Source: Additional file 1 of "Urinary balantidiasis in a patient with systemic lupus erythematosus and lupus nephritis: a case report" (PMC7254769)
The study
The authors describe a 48-year-old woman in Thailand with suspected systemic lupus erythematosus and lupus nephritis, prescribed prednisolone. Her urine was examined repeatedly by light microscopy, using wet preparations, Wright-Giemsa staining and video.

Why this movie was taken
It records, at higher power than the companion movie (100X), a cell the caption names as a trophozoite of Balantidium coli, a large single-celled ciliate. It is a single-panel light microscopy view at 400X magnification, with no fluorescent marker. The specimen is presumably a direct wet mount of her urine; the caption does not state the preparation or which visit it came from. The colours are not described as reporting anything. No clock, frame interval or scale bar is given, and many stored frames are duplicates (about 485 distinct of 1947). The framing and zoom differ between the first and last frames, so position and size should be judged against the surrounding material.

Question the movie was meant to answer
What do the shape and visible features of the cell look like, and does it move, and if so, how?

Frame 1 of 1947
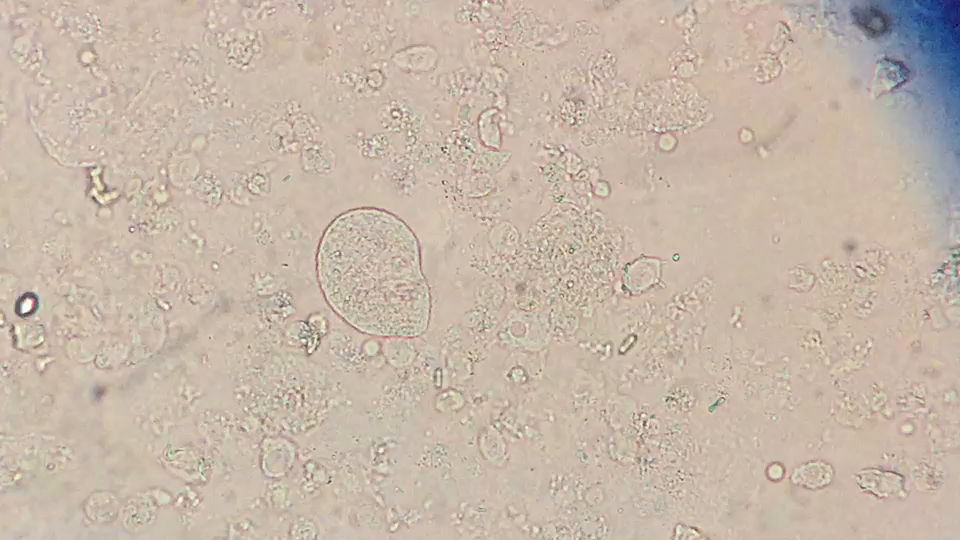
The scene centres on one large cell in a crowded, presumably urinary, sediment, which the caption names as a Balantidium coli trophozoite. In work on this ciliate, the trophozoite is the feeding, swimming stage. Rows of cilia beat in coordinated waves to drive it forward, usually with rotation, and denser cilia sweep food into a mouth-bearing groove, the vestibule, near the front. Inside lie a large macronucleus that runs daily cell activity, a small micronucleus, food vacuoles and contractile vacuoles that expel water. It normally lives in the large bowel, so urine is an unusual place, and contamination or a free-living ciliate must stay open; Colpoda, for example, is also kidney-shaped.

Here the cell is intact, with a smooth, continuous boundary and finely granular cytoplasm. One side is indented, leaving a narrower lobe beyond the notch, which could be the oral region. Faint streaks in the cytoplasm beside it might be oral ciliature, but I cannot resolve cilia, a nucleus or a definite contractile vacuole. It is several times wider than the rounded cells around it, probably leukocytes or epithelial cells, among granular clumps and small rods. One frame cannot show motility; the test is whether it moves independently of this debris.

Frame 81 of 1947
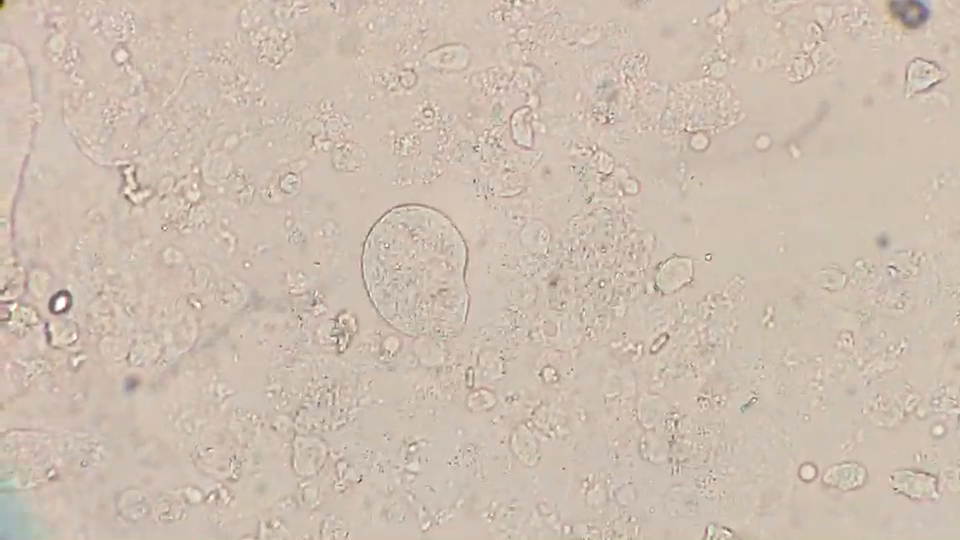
The large cell shifts and turns slightly in place, the first sign that it moves independently of its surroundings. The whole field drifts, but the cell gains roughly a tenth of its own width on the surrounding debris, edging toward the large granular clump. The end away from the notch moves further than the lobe, so the body turns by about 12 degrees. The indentation persists on the same side and, if anything, deepens slightly. A small round cell just below it also slips by about its own width against its neighbours, perhaps pushed or drawn by a local current.

Gradual turning with almost no travel fits weak ciliary beating in a crowded or compressed preparation, but no cilia are resolved, and local fluid flow could move a loose cell past debris stuck to the glass. The boundary stays intact. The streaks beside the notch are less distinct, probably from a small focus change, so they remain weak evidence for oral ciliature.

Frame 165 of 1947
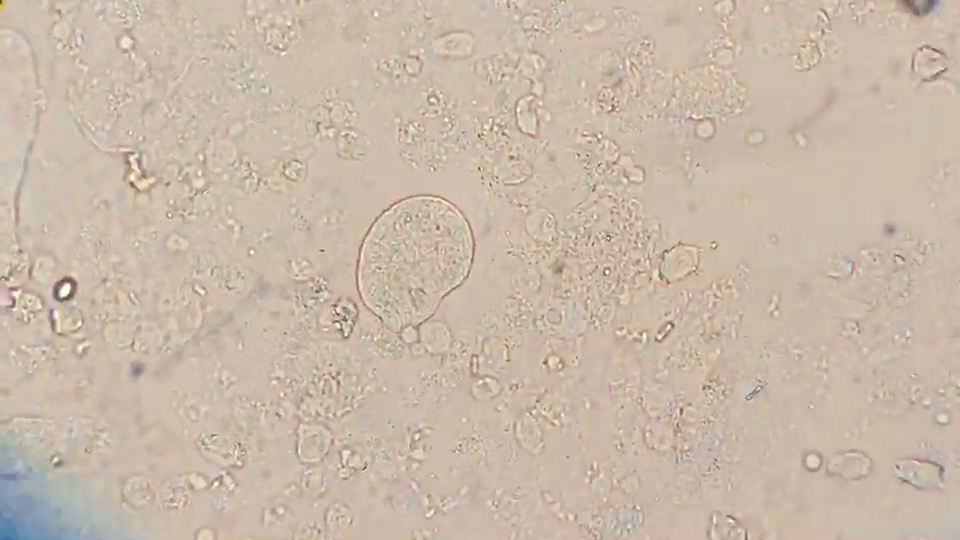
The large cell turns through about 45 degrees almost in place, which strengthens the case that it is alive and moving itself. Nearly all of the turn comes in the first half: the narrow lobe swings away from the notched side, then almost stops with its tip against a small round cell. Measured against the debris, the centre slips by less than a tenth of the cell's length. The outline now reads as a pear tapering to a blunt tip, yet its length, its width along the body and its area change by only a few percent. The notch stays on the same side, nearly two fifths of the way back from the tip. The cell is therefore mainly turning in the plane, with little sign of rolling onto another face; contact may bend the tip slightly.

The small round cell noted earlier shifts by about its own width until it sits against the tip, also mostly in the first half, while nearby clumps hold position. It moves opposite to the sweep of the lobe, so a local ciliary or return current is more likely than a push. Short paired streaks now show in the lobe beside the notch, as oral ciliature might. I see no cilia and no ingestion, so the tip cannot yet be called the mouth.

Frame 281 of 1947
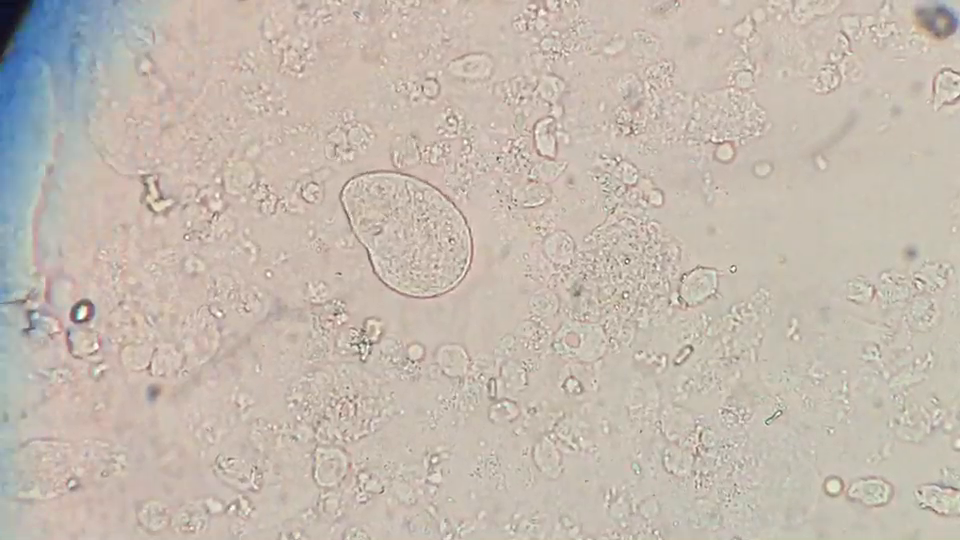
The cell now pivots strongly under its own power. Its narrow lobe sweeps through nearly a third of a turn, about 105 degrees, slowly at first and fastest midway, while its centre shifts by about half a cell width against debris that largely holds its arrangement. A passive current would be unlikely to spin one cell this far and leave its neighbours in place, so locomotion is now the best explanation. In other ciliates, uneven beating across the surface turns the body this way; cilia remain unresolved here, so the motor is inferred.

The small round cell is left behind as the lobe swings off, so it was neither attached nor ingested. The clump beside the lobe's path looks rearranged, probably brushed by it.

As the cell begins to travel it becomes about 6 percent longer and slightly narrower, and the pear reads as a bean again. Its outlined area stays constant and the notch keeps its side and depth, which fits mild flexing better than rolling over. The oblique streaks stay beside the notch and travel with it, which strengthens the case for an oral groove there, though Colpoda would also fit.

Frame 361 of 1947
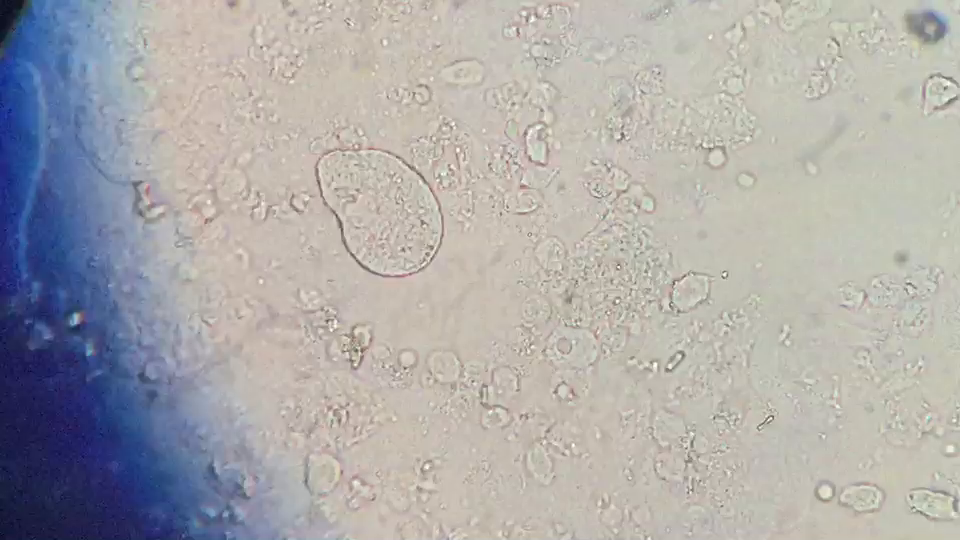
The cell switches from pivoting to a short glide and moves with its narrow lobe leading, which supports that end being the front. Measured against debris that largely keeps its arrangement, it advances about a quarter of its length along the line of the lobe, mostly in the first half of the interval, then creeps. Its heading hardly changes, as expected if ciliary thrust has become more even around the body, though cilia remain unresolved. A small current is a weaker explanation, because the loose material nearby does not stream along with it.

The lobe comes up against small cells ahead, and its tip looks blunter, so crowding may be slowing the cell; it could equally have reduced its own beating. The bean outline persists, with the notch on the same side and the streaks still beside it. This fits an oral region near the leading end, but no particle is seen entering, and Colpoda is not excluded. The spreading dark edge is uneven illumination, not stain uptake.

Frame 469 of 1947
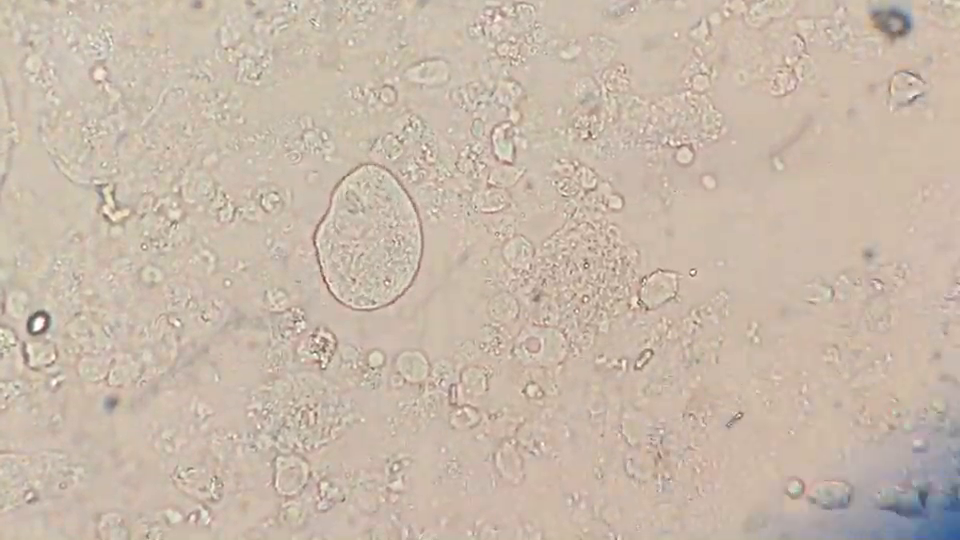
The cell stalls against the small cells ahead, then swings away from them and backs up, so it can change course after meeting an obstruction. It hardly moves for about the first 40 percent of the interval. Its narrow lobe then turns through about 40 degrees away from the notched side while the whole body slips backward by roughly a quarter of its length, turn and retreat running together and the retreat fastest late. The small cells it had pressed against stay put, so drift does not explain this.

In Paramecium, contact at the front opens calcium channels, the cilia reverse, and the cell retreats and turns [PMC8208649]. A weaker version may be acting here, but cilia are unresolved and elastic recoil could contribute.

The notch flattens to a shallow dent above a low bulge, giving an egg-like outline with an intact boundary, probably by slight flexing. The streaks stay in the lobe beside the dent, consistent with a fixed oral structure.

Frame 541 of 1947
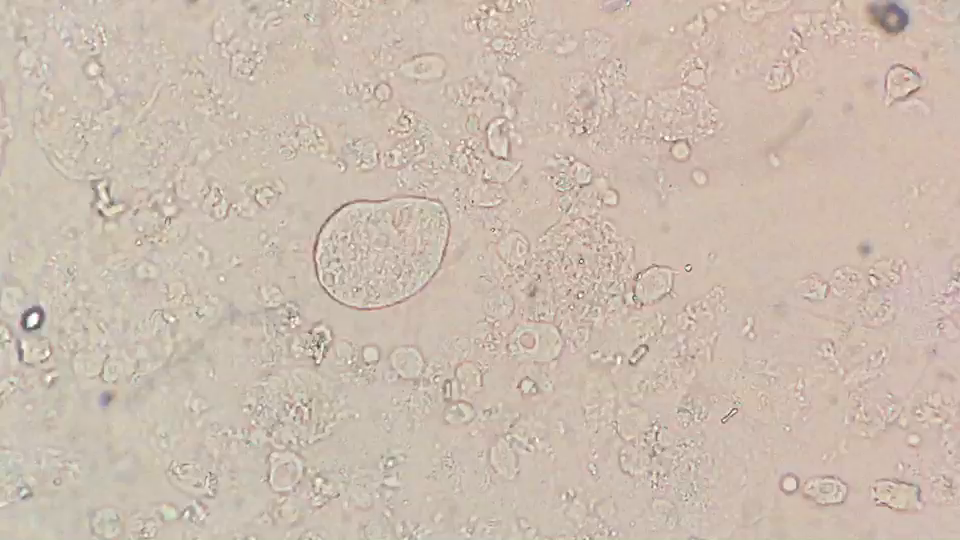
The cell keeps turning away from the obstruction, its front swinging round a nearly stationary rear. The narrow lobe sweeps steadily through about 50 to 60 degrees in one direction, while the broad end barely moves against the debris and the small cells it had touched stay put. It ends with the lobe directed into the gap beside the large granular clump, but has not yet advanced into it.

Backing followed by a pivot about the rear resembles the avoiding reaction of Paramecium, in which the cilia recover unevenly after reversing and reorient the front before forward swimming resumes. This steady, continuing turn weakens elastic recoil as the main cause and favours active, uneven ciliary thrust, although no cilia are resolved.

The notch stays on the same side of the lobe and the streaks travel with it, as a fixed oral groove would. The boundary remains smooth and the indentation shallow, so most of this change is turning in the plane, with only slight rolling or flexing.

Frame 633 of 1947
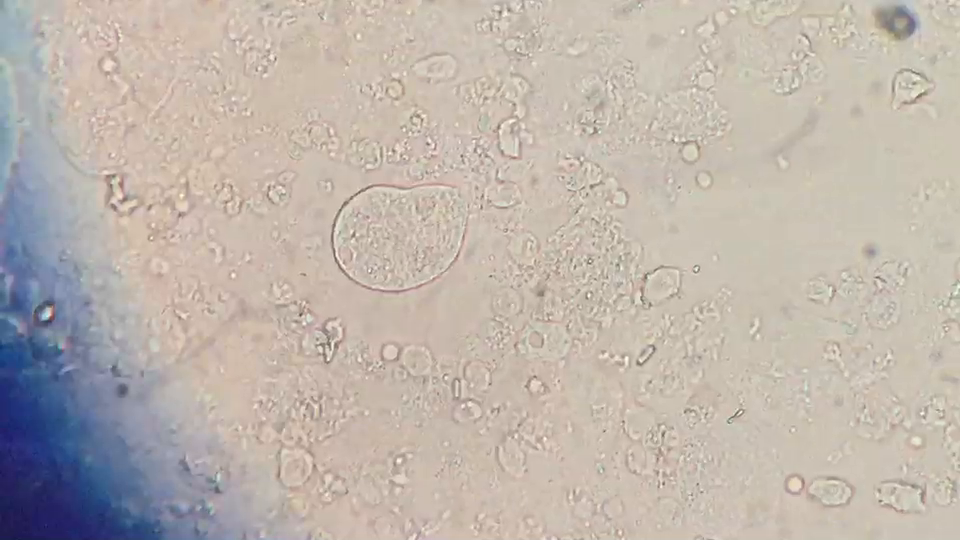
The cell slows to a creep, and its strong pivot is nearly over. Measured against debris that keeps its arrangement, it gains only about a tenth of its length, gradually, moving obliquely toward the small cells beyond its notched side. The lobe turns only slightly further and comes a little closer to those cells without clearly entering the gap beside the clump. In Paramecium, forward swimming resumes after the avoiding turn; this could be a weak version, with crowding or feeble ciliary thrust limiting it, but no cilia are resolved.

The lobe sharpens to a corner and the notch persists on the same side, so the cell is probably rolling or flexing slightly. Its streaks are less distinct, adding nothing for an oral groove. A small round cell near the rear edges toward its neighbour, possibly in a local ciliary current, though it could be loose and drifting. The boundary stays intact, and the moving dark edge is uneven illumination.

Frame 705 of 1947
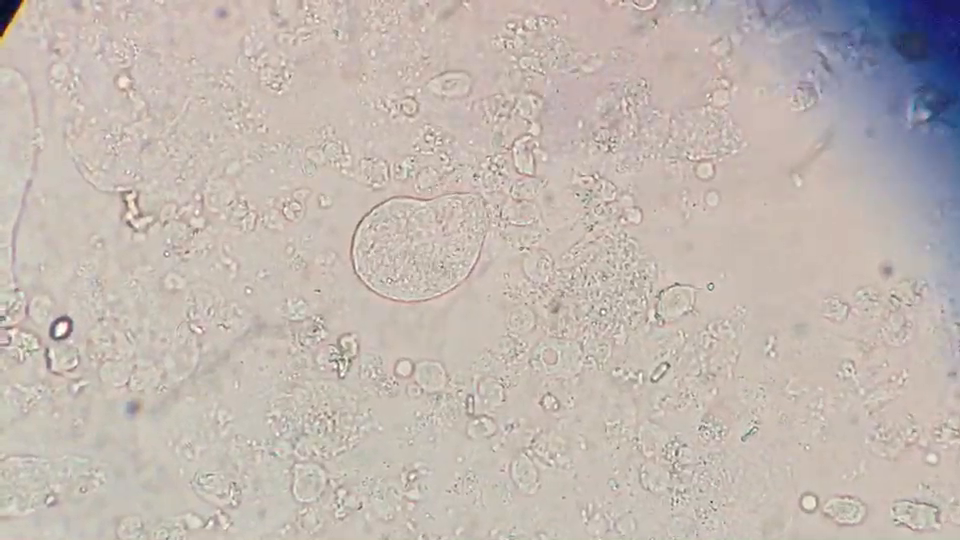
The cell keeps creeping with its narrow lobe in front and nudges into the small cells ahead. Against debris that holds its arrangement, it gains only about 5 to 8 percent of its length, gradually and along almost the same oblique path as before. The lobe turns very little, so the reorienting phase appears to be over. The nearest small cell and the granules at the tip begin to yield, shifting ahead of the lobe by about 3 percent of the cell's length while a bright cell just beside them stays fixed. That suggests a real but weak forward thrust pressing on loosely held neighbours. Cilia are still unresolved, and a slight local current could add to the shift.

The notch deepens a little and the pointed corner of the lobe becomes rounder, restoring more of the bean outline. This again fits slight rolling or flexing, perhaps with some blunting by contact. Faint streaks are visible in the lobe again, weakly supporting a fixed oral structure, but no particle enters. The boundary stays intact. The sweeping dark edge is changing illumination, and the cell shows no obvious response to it.

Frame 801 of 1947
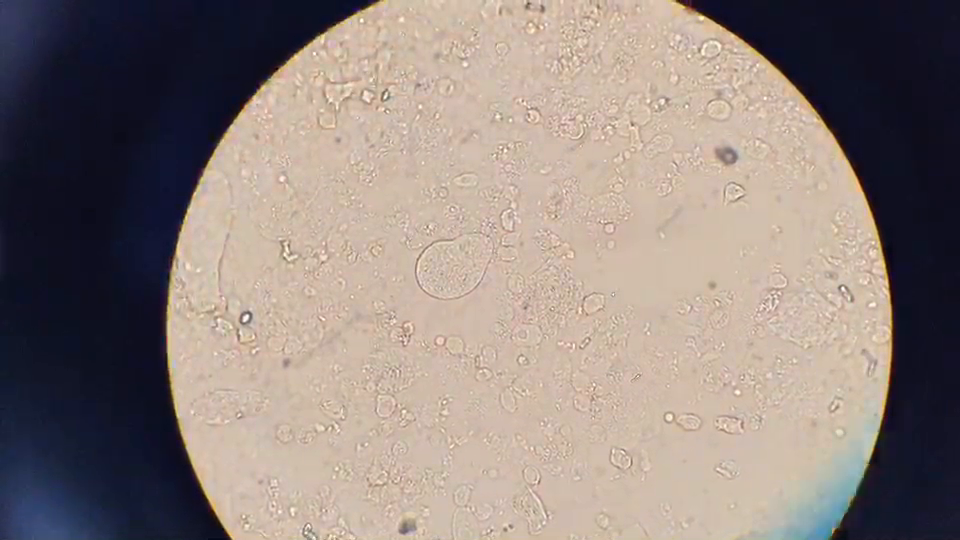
The cell is still creeping forward with its narrow lobe leading, and it is slowly wedging that lobe in among the small cells at its tip. It looks much smaller only because the view has zoomed out. Measured against debris that keeps its arrangement, its broad rear has gained about 7 percent of its length along nearly the same path, the pace of the previous step. The lobe tilts about 10 degrees toward the notched side. The small cell beside the tip shifts by a further 2 percent or so of the cell's length and the one above it is squeezed narrower, while a bright cell close by does not move. Weak thrust against yielding neighbours is the likeliest reading; no cilia are resolved.

The bean outline, the notch and the smooth boundary persist, so there is no sign of rounding up, encystment or lysis. The streaks are too faint at this scale to test the oral groove. In the wider view I cannot pick out a second, similarly moving cell, and clumps away from the lobe stay fixed, so the motility seen so far belongs to this one cell.

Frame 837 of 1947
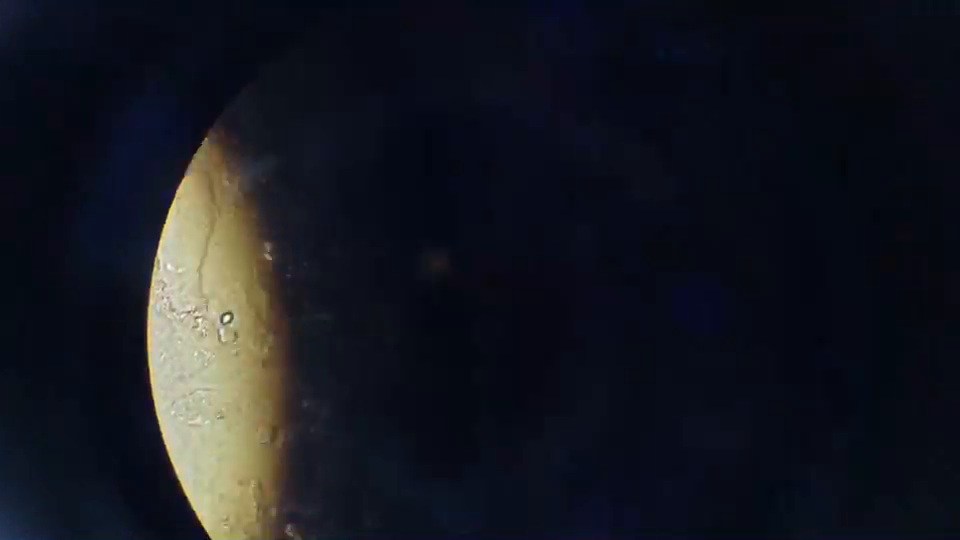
The large cell is still pressed against the small cells ahead before it is lost from view, and any movement is very slight. While it remains visible, its broad rear shifts by only about 2 percent of its length, with no retreat or turn. That is near the measurement error, but it is also what the earlier creep would give over so short a view, so there is no evidence here of a pause or of reduced thrust. No cilia are resolved. The outline stays smooth and intact up to the last clear view, giving no sign of lysis.

The cell then vanishes because the light over that part of the field is cut off, not because it swam away or burst. The small cells and strands still lit keep their arrangement, so no flow swept the preparation. What the cell does in the dark, including any response to the light change, cannot be judged until it reappears.

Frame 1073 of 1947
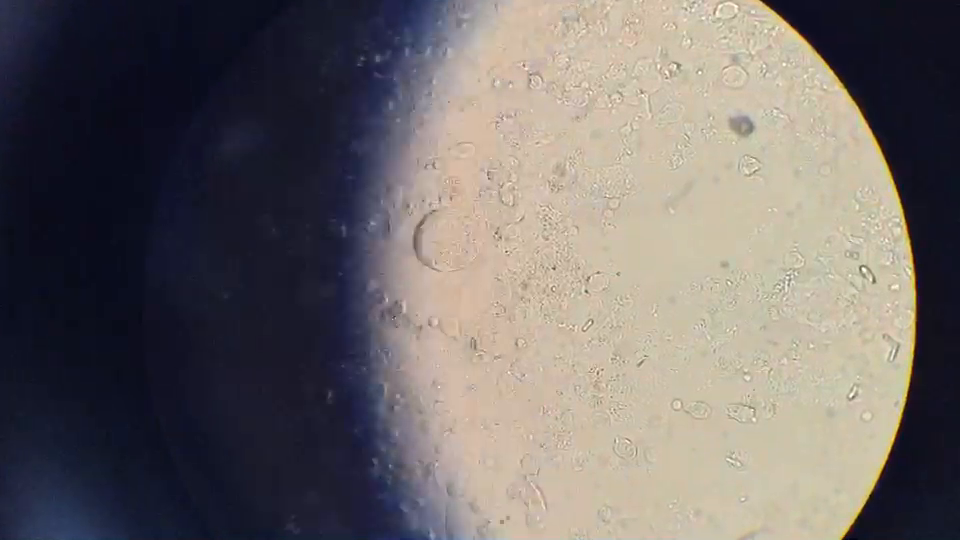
The large cell keeps creeping, very slowly, with its narrow lobe pressed in among the same small cells. When light returns it has not moved off, so the blackout hid no escape. Measured from its broad rear against fixed debris, it then advances steadily along the earlier oblique path by about 8 percent of its length since it was last clear, at roughly half its previous pace. Over the first half of the interval the lobe also tilts a few degrees further toward the notched side. This is a sustained weak thrust held back by neighbours; cilia remain unresolved, though so steady a movement of one cell past fixed debris makes general drift unlikely.

The body is pear-shaped with granular cytoplasm, a notch and an intact boundary when contrast is good. It fades almost completely and then reappears, so the fading is an optical effect and not lysis. The final rounder appearance comes from oblique lighting that emphasises only one edge, so it is not evidence of encystment. The lobe is too faint at the end to judge small turns.

The repeated light changes provoke no visible swimming or withdrawal, though this is not a controlled test of light sensitivity.

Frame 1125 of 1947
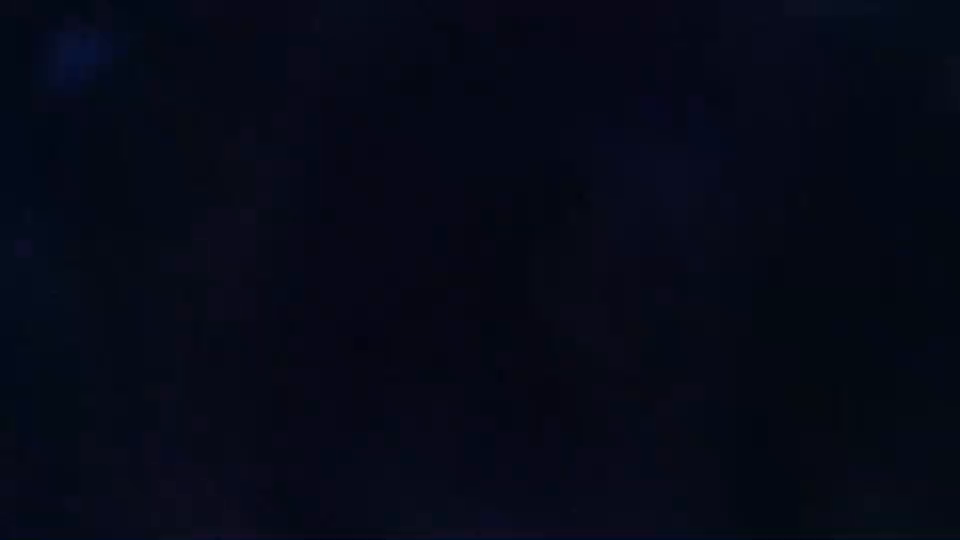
The large cell goes on creeping almost imperceptibly until the light is lost again. As the view magnifies, its broad body gains only about 3 percent of its length on the fixed debris, and its narrow end still bears on the small cells ahead. The small cell just beyond the lobe is pushed outward by somewhat more than this, while a bright cell beside it holds its place, so the cell is still exerting force and is not simply resting. Its neighbours, weak ciliary beating or both could keep the pace this low; no cilia are resolved.

Clearer contrast shows a smooth, intact boundary, finely granular cytoplasm and a pear-like outline with a blunt, rounded lobe. This supports the earlier reading that the rounder appearance came from oblique lighting, not encystment. The cell looks larger because of the zoom, with no sign of swelling. The notch is too shallow in this view, and the streaks too faint, to test the oral groove further.

The final darkness hides the whole preparation, so the cell's state there is unknown.

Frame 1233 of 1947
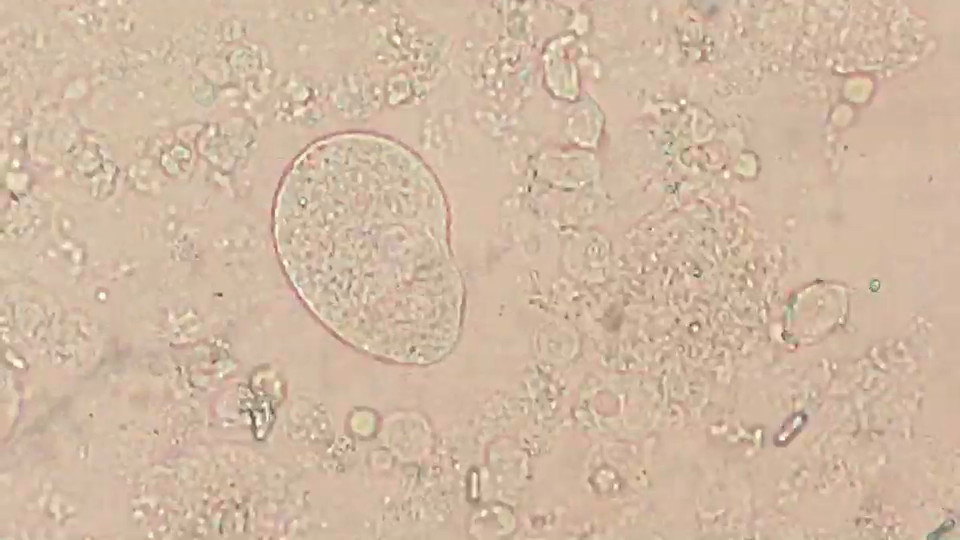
The large cell breaks off its long push by backing out and then pivoting away. When light returns, the lobe still presses on the small cells and the body is nearly still. The cell then slips roughly rear-first by about a fifth of its length as the lobe begins to turn, and the lobe swings on through about 80 degrees in all, always away from the notched side and fastest late in the interval before slowing. By the end its centre lies about a third of its length from where it had been held. As the lobe withdraws, the neighbours it had pushed aside move partly back, one by about a tenth of the cell's length, while other debris holds its arrangement.

This repeats the backing and turning seen at the first obstruction, here only after a long contact. In Paramecium the avoiding reaction has the same order, and its front is described as turning away from the oral groove [PMC8208649]. Recoil of the squeezed neighbours could help the first slip but not the continuing turn, so active, uneven thrust is the likeliest cause; cilia remain unresolved. The lobe now faces more open space, with no clear glide yet.

The notch and bean outline are clear again, with an intact boundary. Oblique streaks reappear in the lobe beside the notch, again supporting a fixed oral structure. A faint rounded area near the notch could be a vacuole, nucleus or oral cavity.

